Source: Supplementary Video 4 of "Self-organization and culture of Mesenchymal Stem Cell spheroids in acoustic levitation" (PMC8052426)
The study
The authors culture human mesenchymal stem cells (MSCs, from adipose tissue of one donor) for 24 h as aggregates held in acoustic levitation, in a perfused PDMS chip with a 2 MHz ultrasonic transducer, then test the condition and properties of the cells.

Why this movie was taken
After levitation, spheroids were collected, reseeded in culture plates without ultrasound and followed by video microscopy (the text cites a Nikon Biostation; the methods also mention an Incucyte). Cells appear green on black; the paper does not say what the green label is for this movie. Three panels: left, overview with two spheroids (bar 1 mm); middle, enlargement of the red box at the edge of the lower spheroid (bar 200 µm); right, enlargement of the blue box (bar 100 µm). The printed clock runs from 00h00m to 20h40m, about 10 min per frame if evenly spaced; the delay between reseeding and clock zero is not stated. Straight dark lines at fixed positions are probably image-tile seams.

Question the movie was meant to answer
How do the spheroids and their cells behave on a culture surface after levitation?

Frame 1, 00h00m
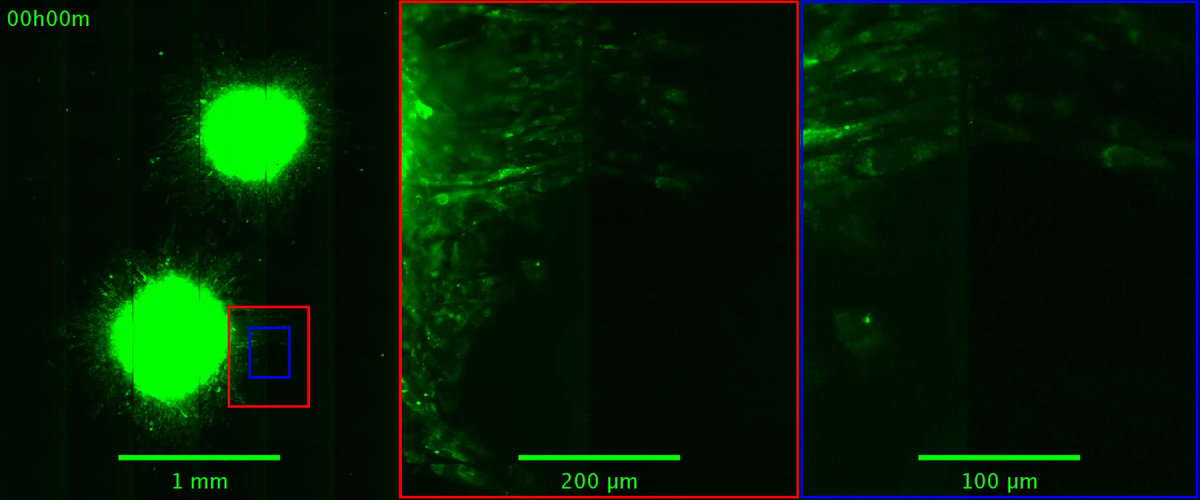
Each spheroid is a dense ball of adipose-derived mesenchymal stem cells, held together after levitation by cell-cell adhesions (in other MSC spheroids, largely cadherins) and probably some matrix of their own. MSCs normally live attached. On an adhesive surface, those at the rim can engage integrins, build actin-rich protrusions and pull themselves outward, so the ball's cohesion competes with adhesion to the plate. The experiment probes whether cells that spent a day without a substrate can still attach, spread and migrate.

They have already begun by clock zero, so this is not the moment of reseeding. Both spheroids remain compact, about 0.6-0.7 mm across, yet each is ringed by a radial fringe of cells reaching roughly 0.2-0.4 mm. At the edge of the larger one, spindle-shaped cells lie nearly parallel and point away from the core, as expected of cells leaving a crowded source for open surface, though a still frame cannot show their movement. The front is uneven: a stream of cells leads while the neighbouring sector lags, so the front bends inward there. One faint cell appears isolated in that sector, but the paper's phase-contrast movie of the same field shows it inside a very thin sheet of flattened cells. The label therefore marks mainly the thick cell bodies and misses thin lamellae. A few rounded cells could be newly attached, dividing or dying. The core is saturated and the label unspecified, so brightness says nothing about viability inside.

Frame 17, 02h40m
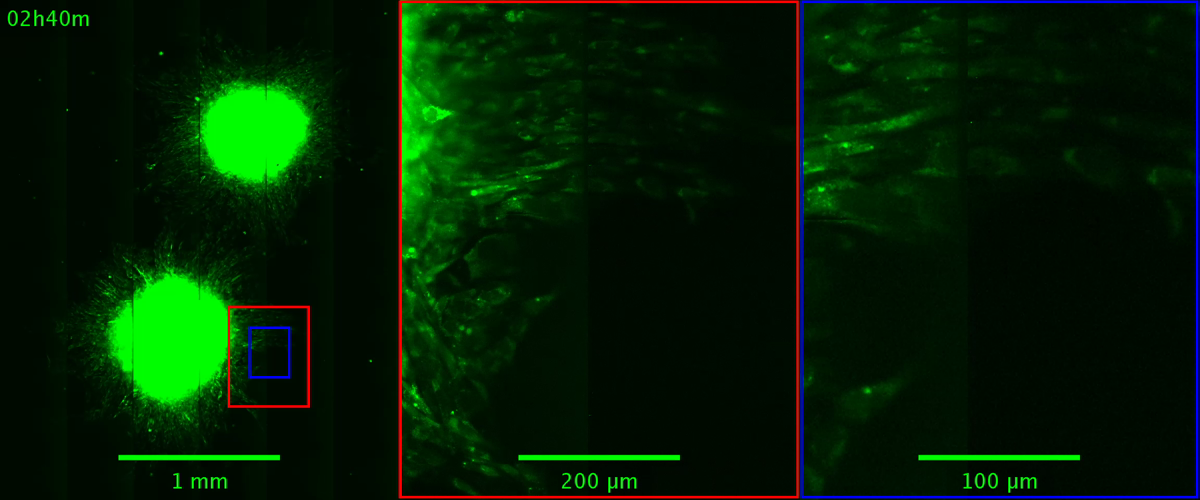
The rim cells are migrating: these frames confirm that the radial fringe is an outgrowing front. The leading stream extends farther from the core, and individual cells can be followed. A cell at its tip advances about 30 µm, then turns toward the lagging sector. The faint cell at that sector's edge covers roughly 40 µm and changes from blunt to a tapered wedge, so it is alive, attached and polarised; it is not alone, since phase contrast of the same field shows thin lamellae around it. Both cells move at about 10-20 µm/h.

The lagging sector is now catching up. Between the stream and the cells below it, a large cell spreads as a broad, thin sheet with a curved edge, probably a lamellipodium driven by branched actin. Its neighbours push protrusions outward. The faint edge cell moves mostly sideways along the rim, away from the stream, so the sheet's free edge and contact with neighbours probably steer cells as well as the outward pull from crowding.

Both cores keep their size, so early outgrowth draws on few cells. Displacement of existing cells, without division, explains what is visible.

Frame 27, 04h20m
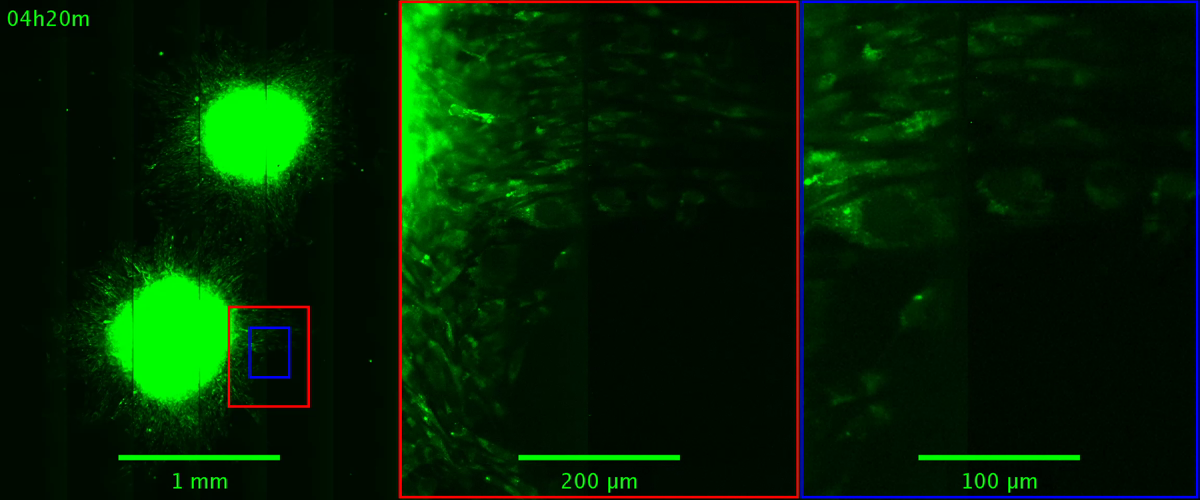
The margin cells now differ in how they move: those flanking the stream spread and nearly stop, while cells of the lagging sector keep migrating. One cell on the stream's edge flattens into a rounded fan about 80 µm across, consistent with broad lamellipodial adhesion. Farther out, its neighbours become oval with dim centres, probably nuclei that exclude the label, and shift only 10-20 µm toward the vacant surface. The tip of this flank hardly advances, so the turn noted earlier was the start of sideways spreading.

The faint edge cell instead reverses. It had been moving away from the stream; it now covers about 65 µm obliquely outward and back toward the stream's flank, some 40 µm/h and well above its earlier pace. In phase contrast of the same field it stretches into a spindle whose long, thin tail is drawn in behind it, so a new front has replaced the old one. Other cells of its sector move outward behind it, and the inward bend between sector and stream becomes shallower. Near the core, a bright cell's front advances about 50 µm but its rear only about 35 µm, stretching it: protrusion outpaces rear detachment.

Neither core visibly shrinks, and no division is evident.

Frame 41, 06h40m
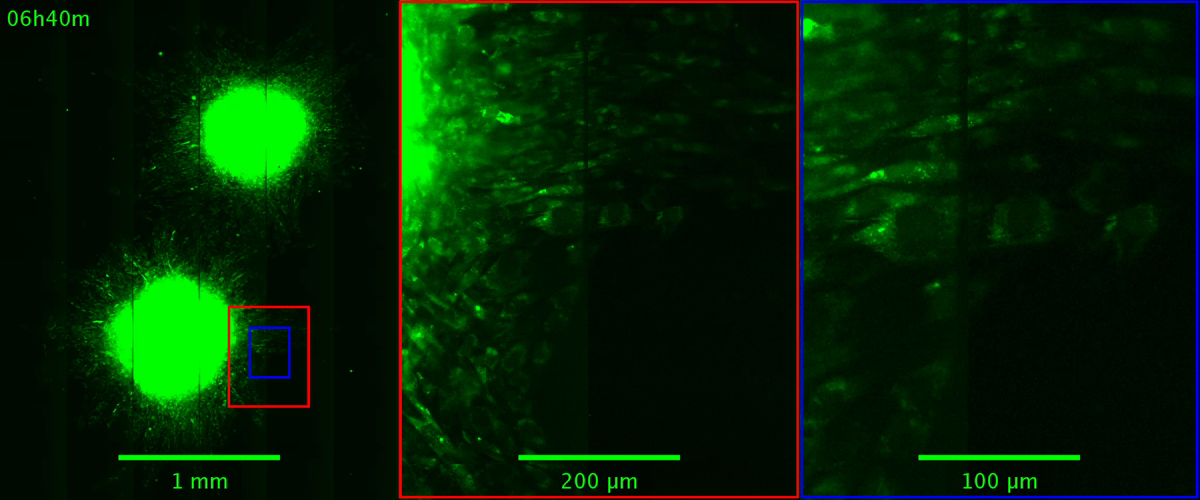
The stream cells keep crawling outward while its flank barely advances. Inside the stream, two spindle-shaped cells move radially about 25 and 40 µm along nearly parallel paths, keeping their shape. Near the core, the cell that had stretched now moves as a whole: its rear gains about 35 µm and its front about 30 µm, so it shortens only slightly. Adhesions at the back are probably releasing about as fast as the front advances.

On the flank, the fan-shaped cell draws its core-facing, puncta-rich side forward about 20 µm and becomes more compact. The outermost of its neighbours drifts about 25 µm back toward the core and the vacant side, so outward movement is a bias, not a rule. Some dim centres are about 30 µm or wider, probably too large for nuclei alone; thin, organelle-poor cytoplasm may contribute.

The faint edge cell slows to about 13 µm in total as it nears the stream's flank, in keeping with the slowing of fibroblasts on contact with neighbours (PMC4509518). Cells in the lagging sector edge outward and some broaden, but the front still bends inward there. Both cores remain compact.

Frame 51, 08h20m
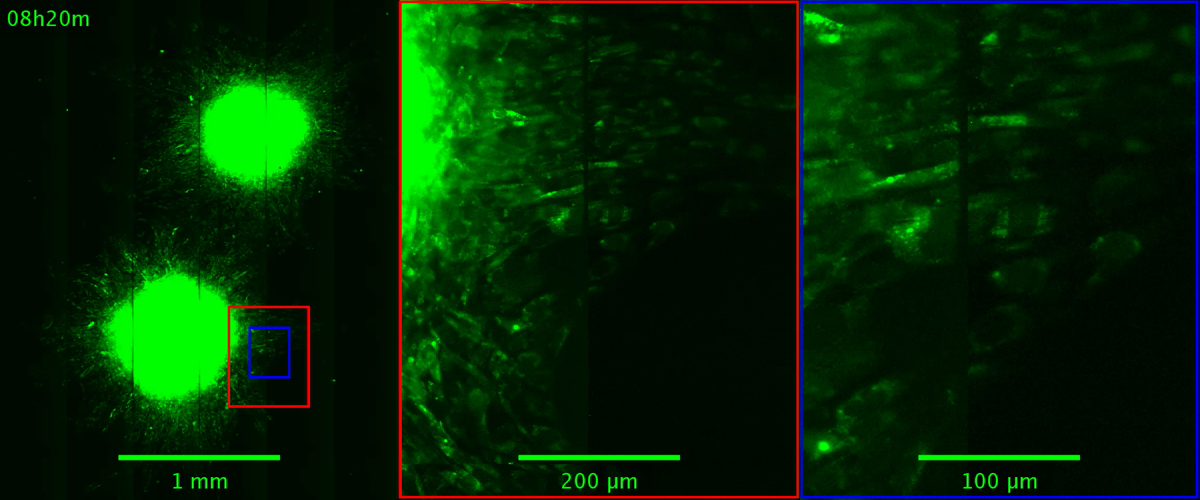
The inward bend beside the stream is being filled from both sides. The faint edge cell, still recognisable by the bright punctum at its margin, advances about 35-40 µm and settles against the stream's flank as a dim-centred oval. From the lagging sector, a second dim-centred cell moves out behind it. Farther back, a bright cell travels steadily for about 45-50 µm. At roughly 20-30 µm/h, the followed cells outpace most of the flank: the compacted fan cell moves only about 10 µm and its oval neighbour almost none. The outermost flank cell rounds into an oval and drifts about 15-20 µm toward the vacant surface, probably because protrusions persist where neighbours do not block them.

In the stream, one spindle cell covers about 35 µm, mostly before 07h50, then slows; the parallel cell beside it advances under 10 µm. Neighbours therefore share direction but not pace, arguing against a uniformly pushed sheet.

Between the two spheroids, their fringes have now met, so the outgrowths form one field of cells while both cores remain separate and compact. The saturated core edge bulges slightly, perhaps from cells emerging at its base, though focus could contribute.

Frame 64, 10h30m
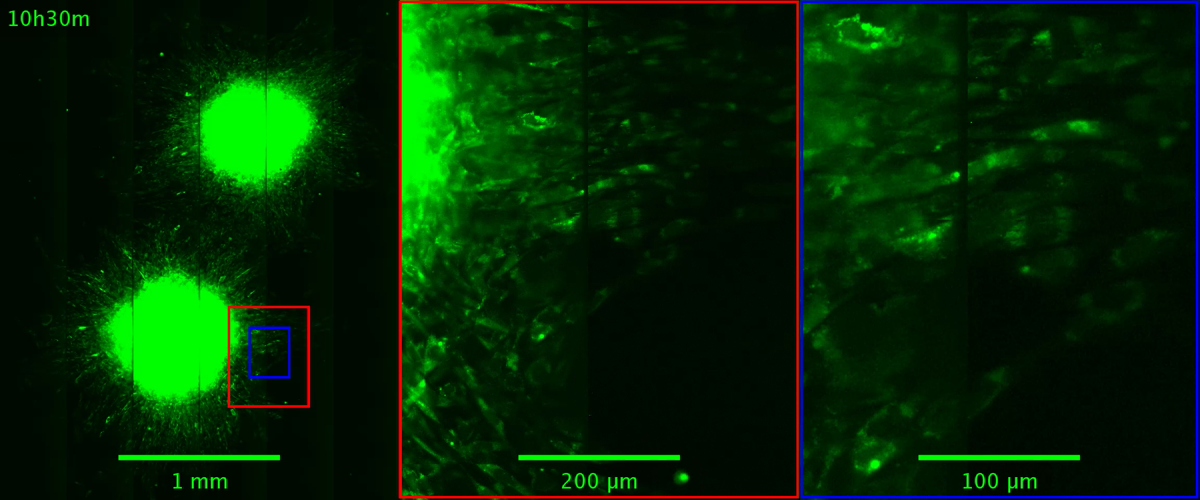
The stream cells resume crawling, now in step: the two spindle cells each advance about 40 µm, roughly 19 µm/h, almost end to end. Both had slowed earlier, and the lagging one now matches its partner, so the earlier difference in pace was partly a pause. Shared alignment or contact guidance probably keeps them on one track, but they could also be pulled by mutual adhesion.

In the gap, the second dim-centred cell leads, travelling about 70 µm outward, mostly after 09h20. A slender cell follows with a thin process aimed along the same route. By contrast, the bright cell of the lagging sector advances about 30 µm, nearly all before 09h20, then almost stops. Migration is therefore intermittent, cell by cell.

The former fan cell narrows as its puncta advance about 15 µm, suggesting repolarisation.

A bright, round body over the vacant surface shifts more than 100 µm in 40 min, too fast for crawling, so it is probably a drifting cell or debris. Both cores stay compact.

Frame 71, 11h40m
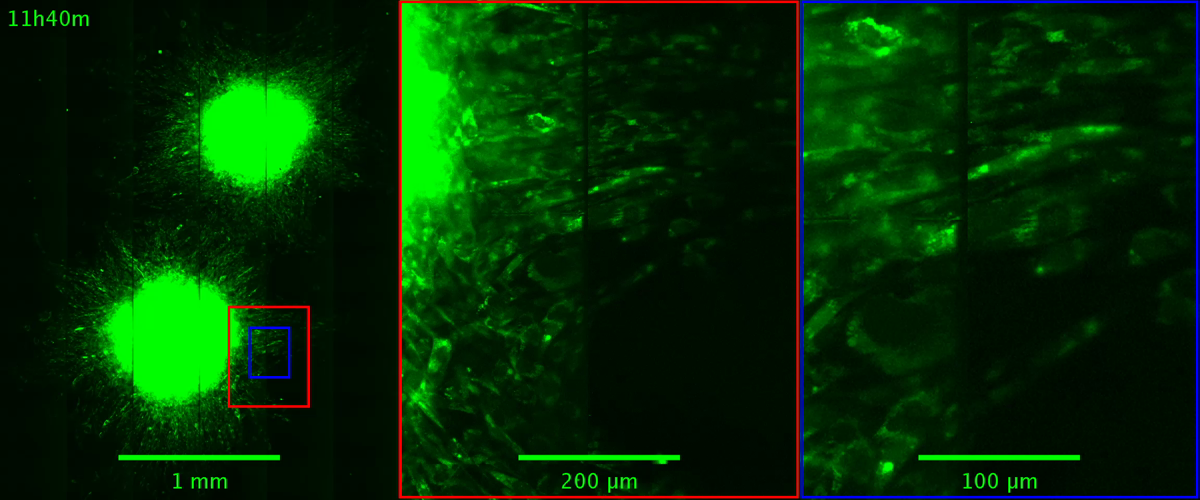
Cells now advance quickly along the curved free edge beside the stream, while the older stream slows. The slender follower pushes its front about 65 µm obliquely outward, some 55 µm/h and among the fastest paces so far. It stays long and narrow, with a faint tail trailing behind, so strong protrusion at one end probably outruns rear release. Ahead, the leader and a second dim-centred cell travel side by side about 40-50 µm, so the distance shrinks. In phase contrast of the same field, these cells lie parallel to the concave border of a continuous sheet. Their shared route is thus the sheet's own edge; in epithelia, contractile actin cables pull cells forward at concave fronts (PMC10482382), and something similar may act here.

In the stream, the two spindle cells advance only about 15 µm each and now form an almost continuous strand, consistent with contact or overlap. The former fan cell gains about 10 µm. Nearer the core, the large, dim-centred cell that had spread as a thin sheet beside the stream shows a clearer curved rim; phase contrast shows a single big nucleus inside it, and it has been inching outward.

The round body now shifts about 35 µm over the whole interval, so it may be settling. Both cores remain compact.

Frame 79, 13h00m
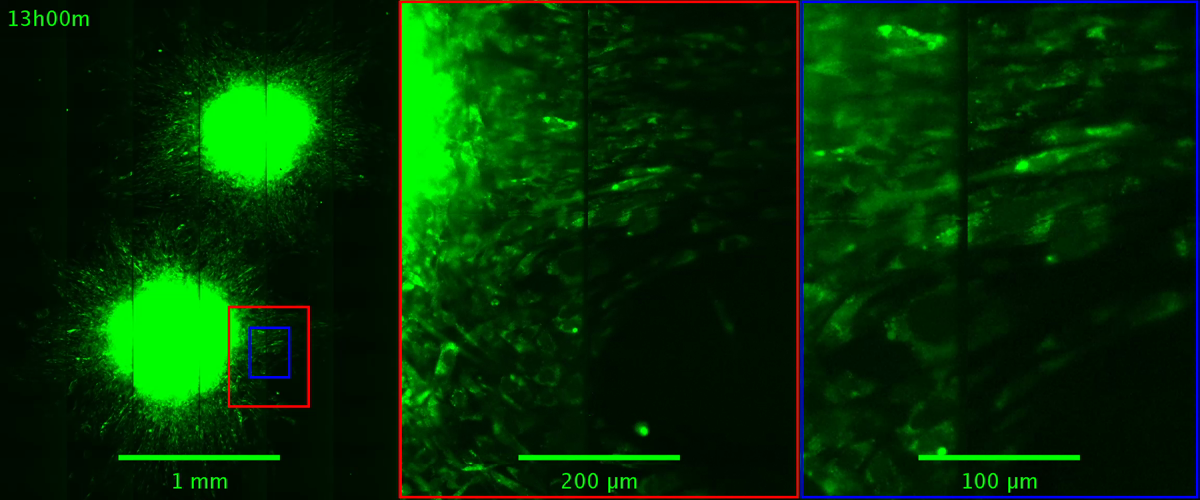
One cell now leaves the sheet's edge for open surface. It was the inner-edge partner of the leading dim-centred pair: it extends along the rim into the vacant area, its body follows, and by 13h00 it lies clear of its neighbours as a narrow spindle, about 55 µm from where it stood at 12h00. Phase contrast of the same field shows a long thin process preceding the body and the rear coming away from the sheet, so protrusion into free space came first and cell-cell detachment followed. It has turned away from the shared route. The slender follower stays on that route and advances its front another 55 µm or so, about 40 µm/h and slower than before.

In the stream, the rear spindle cell moves about 25 µm, faster after 12h30, while its partner advances much less. They now overlap partly side by side, so they behave as independent crawlers that slide past one another rather than a fixed chain.

The broad, flattened cell near the core draws its puncta-rich rear margin forward about 25 µm and is clearly migrating. A ring-like cell nearby elongates outward.

The round body drifts about 40 µm by 12h10, then nearly stops: probably settled, but not spread. Both cores stay compact.

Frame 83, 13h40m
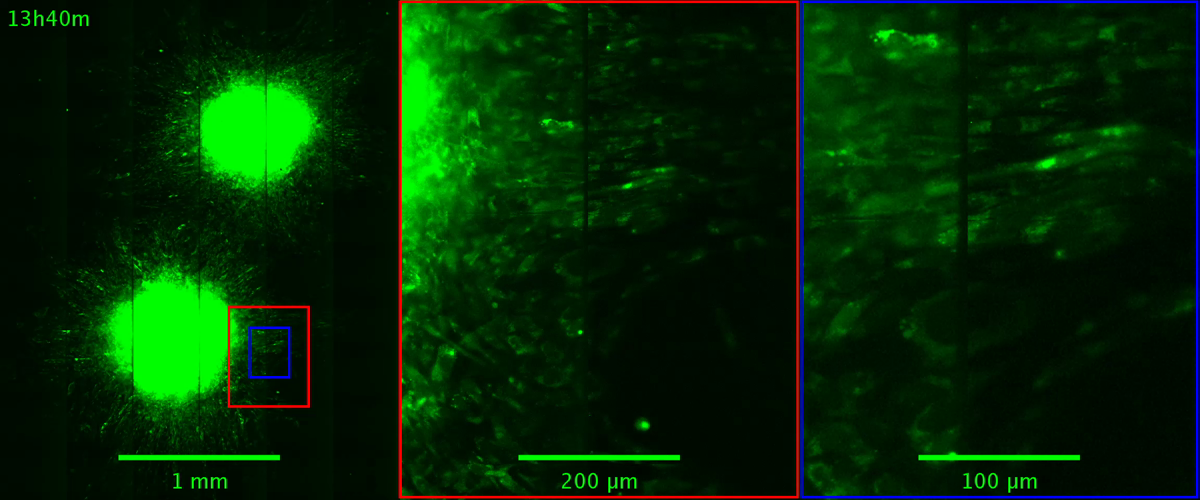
Outgrowth continues, mostly at a slow crawl, and the earlier contrast between neighbours persists. In the stream, the rear spindle cell advances another 15 µm or so (roughly 23 µm/h), nearly all after 13h10, while the tip of its partner hardly moves. The rear cell therefore keeps sliding alongside, which further supports independent traction; the two might still use each other's surface as a guide. A bright, irregular cell nearer the core stays put, so even within this oriented region some cells are not migrating.

The broad, flattened cell again draws its puncta-rich rear margin about 10-15 µm outward, consistent with continued rear release, whereas the former fan cell gains only about 5 µm. At the curved edge, the slender follower gains only 10-15 µm, about half its earlier pace, and the detached narrow cell moves about 20 µm farther along the rim, also slower than its first run. Both keep migrating, so fast runs fade rather than end abruptly. The round body remains unspread.

The saturated core edge appears to retreat, but it fluctuates between frames and the surrounding cells dim too, so this is imaging, not loss of core cells.

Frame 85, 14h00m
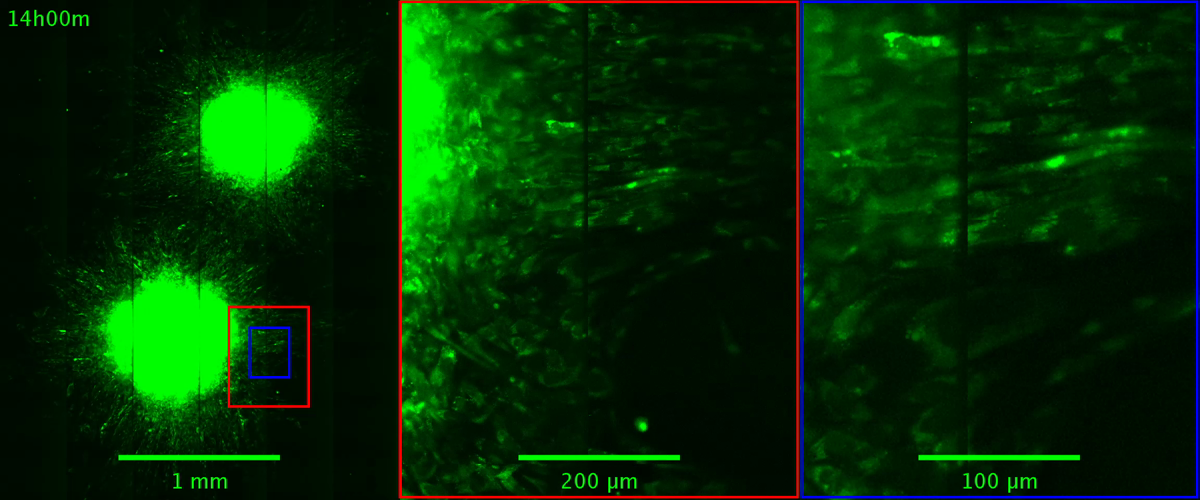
The outgrowth continues as a slow, uneven crawl, and no cell makes a new fast run. In the stream, the rear spindle cell slides about 5 µm farther alongside its partner, roughly 15 µm/h and slower than before, while the partner's tip barely moves. The punctum-bearing cell that joined the stream's flank from the lagging sector advances about 7 µm in steady steps, so it has taken up the stream's outward course.

The bright, irregular cell nearer the core is not fixed after all: its rear draws in about 6-7 µm and its front gains perhaps 3 µm, mostly before 13h50. This small step suggests weak rear retraction, with most adhesions still holding.

At the curved edge, the slender follower gains about 8 µm and the detached narrow cell about 12 µm, roughly 25-35 µm/h. Both still outpace the stream, and the detached cell keeps moving without a neighbour to follow. The round body remains unspread. The saturated core edge expands again within minutes as its surroundings brighten, supporting an imaging cause for its earlier apparent retreat.

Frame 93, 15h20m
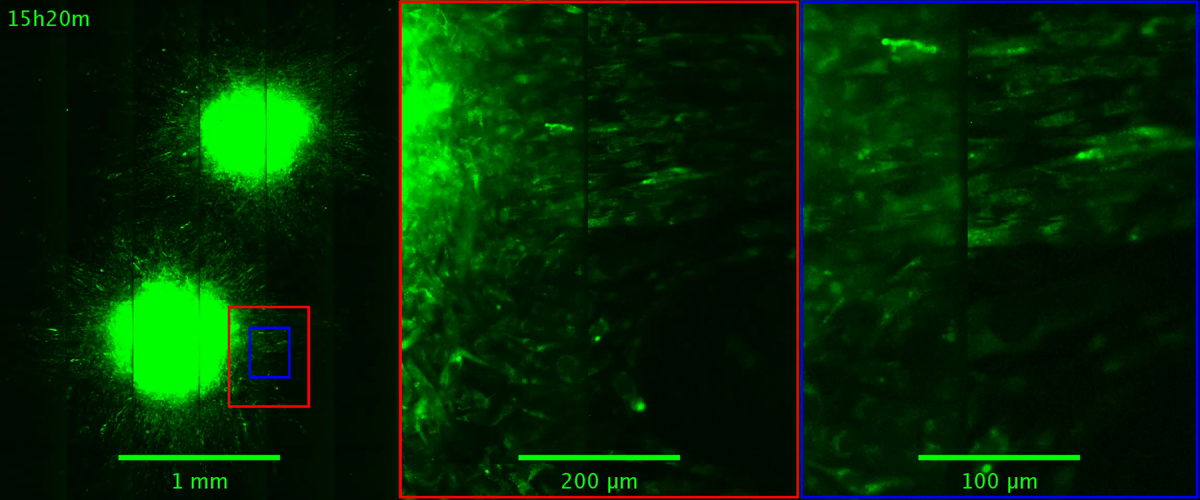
The vacant surface is being covered mainly from its curved edge, where the fast crawling has resumed. The slender follower advances about 50 µm (near 40 µm/h), and behind it the broad, flattened cell moves out from beside the stream, its thin front well ahead of its puncta-rich rear. The punctum-bearing cell on the stream's flank covers about 40 µm, roughly 30 µm/h and far faster than before, so flank cells can accelerate too. The detached narrow cell shortens and broadens while advancing only about 20-25 µm: away from contacts it spreads more than it runs. In phase contrast of the same field, the cell-free area shrinks from about 0.036 to 0.032 mm².

In the stream, the rear spindle cell slides about 20 µm along its partner, roughly 15 µm/h. The bright, irregular cell nearer the core narrows and ends no farther out, so its earlier small step was not the start of sustained migration.

The ring-like cell of the lagging sector moves outward until it touches the round body, which shifts about 40 µm to meet it by 14h50 and then stays at its tip; the body was therefore not firmly settled. The saturated core margin gives way to visible texture, but the whole field dims as well, and both cores keep their size.

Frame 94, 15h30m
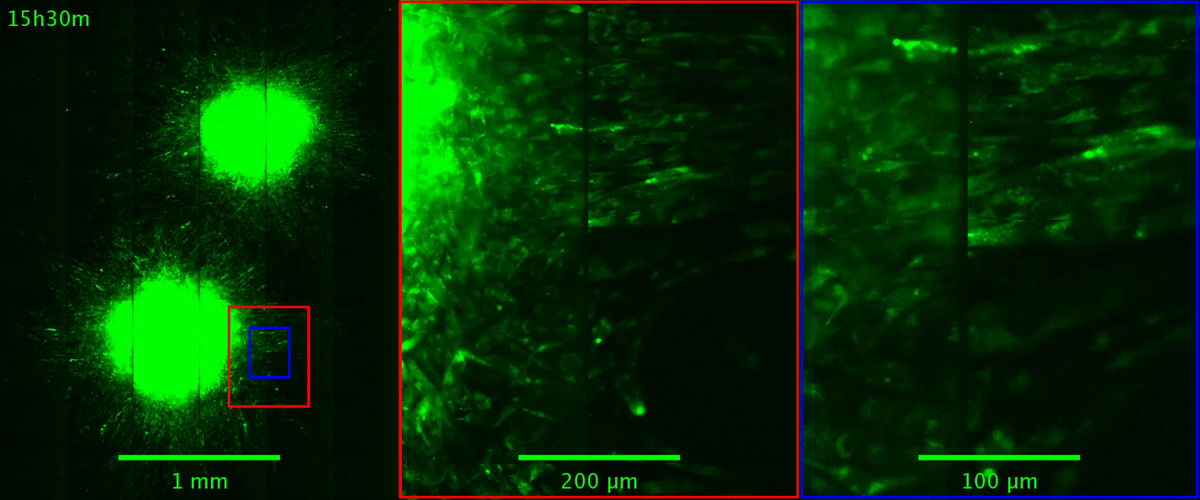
No cell makes a clear move of its own in these ten minutes. The bright, irregular cell nearer the core appears to jump outward, its front by about 12 µm and its rear by about 7 µm, but the surrounding stream shifts about 3 µm outward in the same step, and similar field-wide steps recur every 30-40 min. Its thin front tip is seen again about where it was at 14h50, so the cell has made no net progress since then. A short protrusion may be flickering out and back, without traction that moves the body. The tip points at another elongated cell directly ahead, but the tile seam hides any contact.

In the stream, the rear spindle cell's bright end shifts about 5 µm outward, mostly within that common step. The round body moves only about 5 µm, still capped against the ring-like cell and unspread.

The saturated core margin expands again within 10 min as nearby cells brighten, which weakens the idea that it was thinning. Both cores keep their size.

